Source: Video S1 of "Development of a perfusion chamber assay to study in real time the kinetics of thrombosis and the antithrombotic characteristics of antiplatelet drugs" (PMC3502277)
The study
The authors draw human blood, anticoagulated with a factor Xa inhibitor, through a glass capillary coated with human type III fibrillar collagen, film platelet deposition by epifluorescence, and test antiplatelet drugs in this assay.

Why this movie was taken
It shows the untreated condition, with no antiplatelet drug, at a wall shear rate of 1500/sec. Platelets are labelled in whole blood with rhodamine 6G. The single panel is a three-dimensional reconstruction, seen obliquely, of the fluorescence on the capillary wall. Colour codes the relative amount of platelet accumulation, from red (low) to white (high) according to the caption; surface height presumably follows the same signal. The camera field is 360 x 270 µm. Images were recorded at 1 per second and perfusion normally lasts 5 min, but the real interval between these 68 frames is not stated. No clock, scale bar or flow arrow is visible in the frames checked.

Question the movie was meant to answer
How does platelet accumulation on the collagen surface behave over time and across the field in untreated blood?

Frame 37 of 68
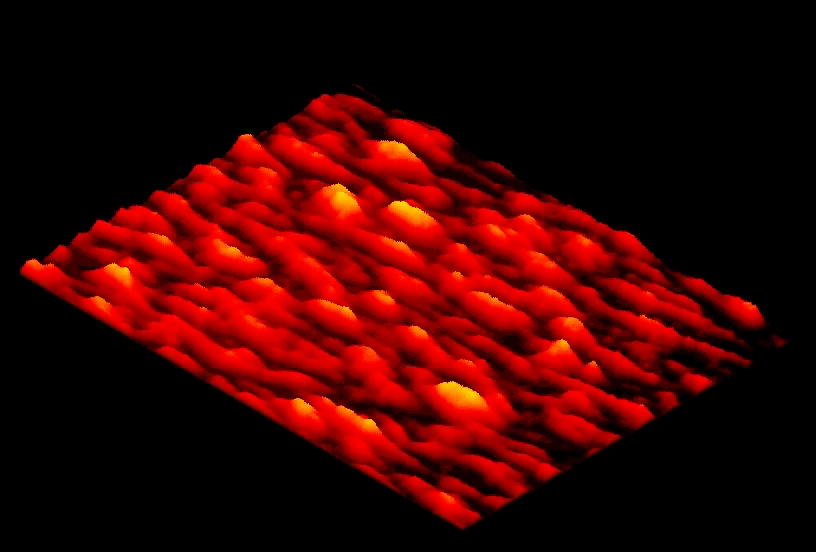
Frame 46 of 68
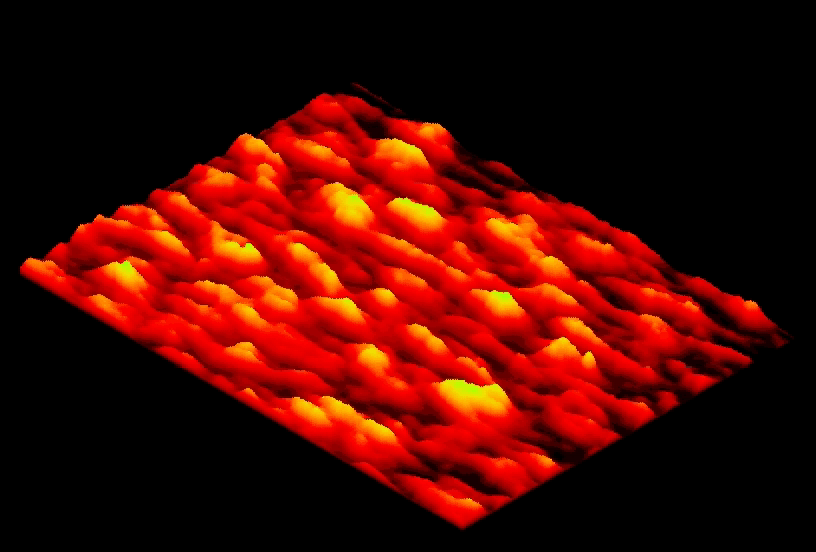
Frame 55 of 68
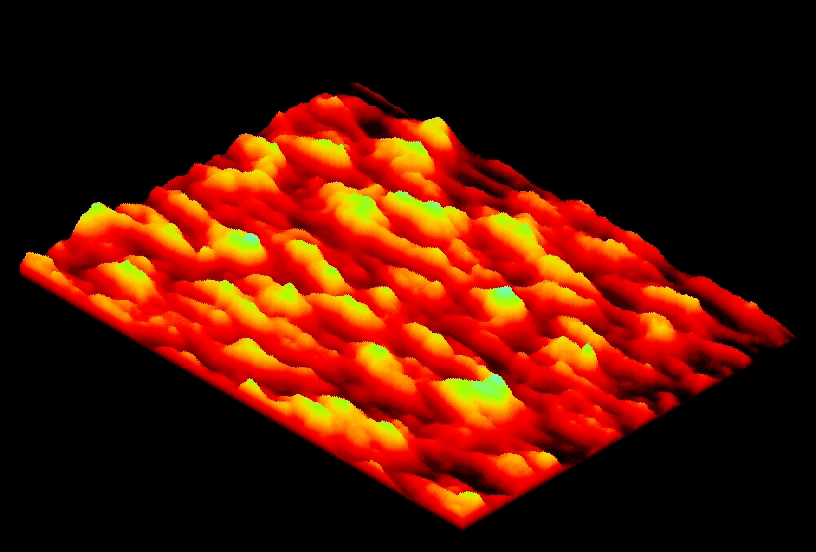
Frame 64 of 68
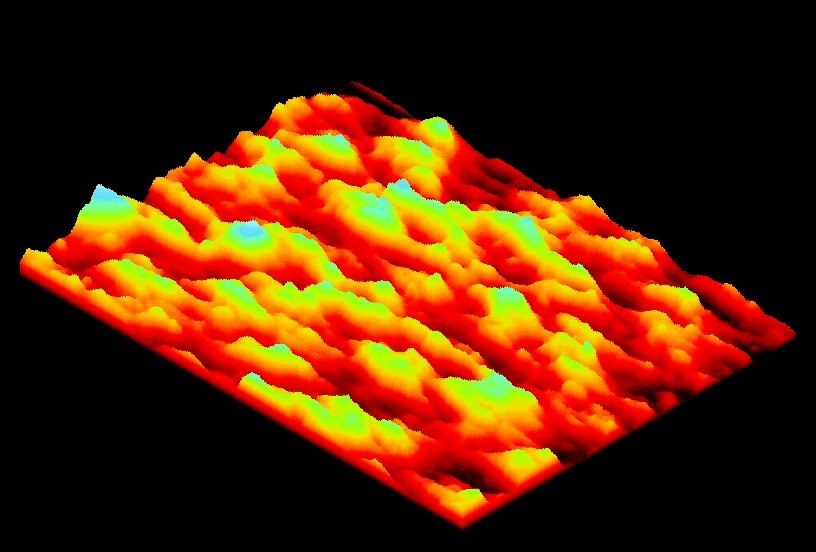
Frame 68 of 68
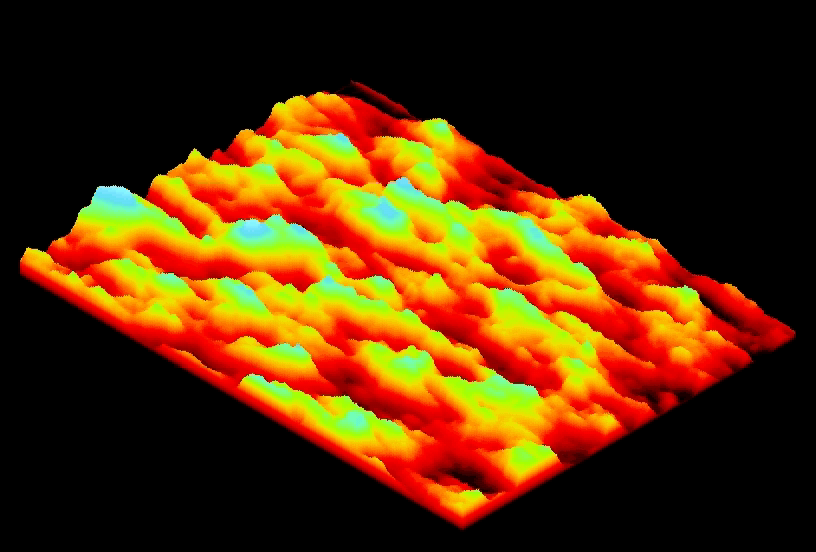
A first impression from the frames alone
Thrombi grow one-sidedly, so the pattern creeps toward the dim end while bases stay anchored. Frames show high rhodamine 6G caps extending repeatedly toward the dim end of the shared axis, while the opposite flanks stay steep and gain less. The background predicts accumulation, not polarised growth. Inference: platelets are captured in the lee of existing thrombi, or loosely bound outer platelets are dragged along. These mean different things for how a thrombus lengthens. Established knowledge: decelerating flow behind a thrombus can promote aggregation. Flow direction is not marked here.

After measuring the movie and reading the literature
Most platelet clots grow more downstream than upstream
When the tilted picture is mathematically flattened, about three in four of the 34 clots measured gained more on one side than the other, the same side toward which loosened clots slide in two drug-treated movies, while their opposite edge moved much less.

Two things must be said first. The tests that would identify the cause (marked or reversed flow, single-platelet label) cannot be run on these files. And one part of the first reading is wrong: after correcting for the tilted view, the flank away from the dim end is not the steep one; by frame 52 it is steeper in only 5 of 34 thrombi.

The central observation holds, with limits. Colour gives the displayed signal and the lift on screen, so each frame can be turned back into a top view. There the pattern shifts toward the dim end by 2 to 4 um per eight frames in all eight windows tested, starting near frame 16, with almost no sideways shift; symmetric synthetic growth shown at the same tilt does not shift. Growth on the dim-end side is larger in 26 of 34 thrombi over frames 37 to 52, against 16 to 20 of 34 in symmetric controls. It is strongest in tall thrombi, 13 of 13, and fades as thrombi crowd: 22 of 34, not significant, over frames 37 to 68. The rear edge is slow rather than fixed, advancing 4 to 6 um against 15 to 17 um in front. A weaker sideways bias may be partly due to hidden slopes.

Flow is unmarked. In both drug movies bright masses move toward the dim end while being lost: 151 patch-steps that way against 10 the other way in one, 176 against 6 in the other. I infer that the dim end is downstream. Both movies also show the same growth bias before that loss.

Cause is untested. No thrombus of 34 loses signal at its old peak or just upstream, so caps are not carried along without new material. That favours capture on the sheltered side. But platelets creeping downstream and being replaced would look alike, and the steepening front and the sliding masses under drug are compatible with creep. I give capture 55% and creep 40% as the main contributor.

The paper's text and five figures report field means, apart from oblique stills in Fig 2D without any flank analysis; Figure S1 was not available. Downstream build-up in slowed flow is established (similar at a contraction), whereas deposits on a finite patch can favour the upstream end. What remains new is only a flank count for one untreated field on flat collagen, with the same direction in two treated movies. It is a quantified case of a known kind.

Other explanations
1. Downstream creep or drag of outer platelets, refilled from upstream (about 40% as main contributor; may act together). For: loosened masses slide that way in both drug movies; peaks move +9 um in 13/13 tall thrombi; the downstream flank steepens, which forward lean of the cap could also produce; PMC8827456 cites collective downstream platelet motion. Against as sole cause: no loss behind the peak (0/34), and no faster advance with height (15-17 um at all contours, but only 6-9 thrombi at the top two levels, so weak). Bulk label cannot exclude it.
2. Oblique-view artefact (<3% for u). Render controls give no u bias in magnitude or count. It may contribute to the smaller v bias.
3. Stage drift (<2%). Rear edges are near-vertical in kymographs while front edges slope.
4. Illumination gradient (<2%). The dim end would reduce, not create, +u gain.
5. Merging with neighbours and blur (about 5% as main cause; clearly affects some contours and probably the late fading of the bias, which is inference). The effect is present when thrombi are still separate, frames 16-24.

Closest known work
Nearest: PMC6763557 (opened, selected passages), a review of Nesbitt 2009 and Westein 2013. Same: platelets translocate into, and build up in, the low-shear downstream zone. Left as new here: only the count and size of the flank difference across a field of thrombi on flat type III collagen; not a new mechanism. The two primary papers were not opened.
PMC3806794 (opened, passages): aggregates grow just downstream of a micro-contraction. Differs: imposed step.
PMC4682839 (opened): 3D growth and shear mapped on one thrombus over 1 s at 1800/s; growth linked to high shear gradient. Differs: no consistent downstream bias stated.
PMC10358939 (opened, passages): aggregates tend to grow parallel to flow at low and perpendicular at high shear. Differs: no upstream/downstream split in passages read.
PMC8827456 (opened, passages): deposits on a finite patch favour the upstream end; collective downstream platelet motion mentioned. Opposite direction at patch scale.
PMC2853564, PMC8745592: titles and abstracts only in search results.

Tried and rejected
Rejected: oblique-view artefact for the u bias; stage drift; rigid translation of caps (0/34 lose signal). Rejected part of the first reading: a steep opposite flank (5/34 by frame 52). Narrowed: my first 13/13 came from the tallest thrombi only; the wider set gives 26/34, and no significant bias over the whole 37->68 interval (22/34). One tall thrombus moved -8 um by frame 68, and one (v165 u143) had a back contour jump of 49-50 um through merging. Height-independent advance is only weakly shown (n=6-9 at the top). In the embolising phases of S2/S3 growth-map correlation is weak (r mostly 0.08-0.35) and often hits the search limit, so not used. The peak tracker hops between masses in S3, so direction now rests on local block matching. First processing of the other movies timed out and was redone. Frame interval unknown, so no speeds per second.

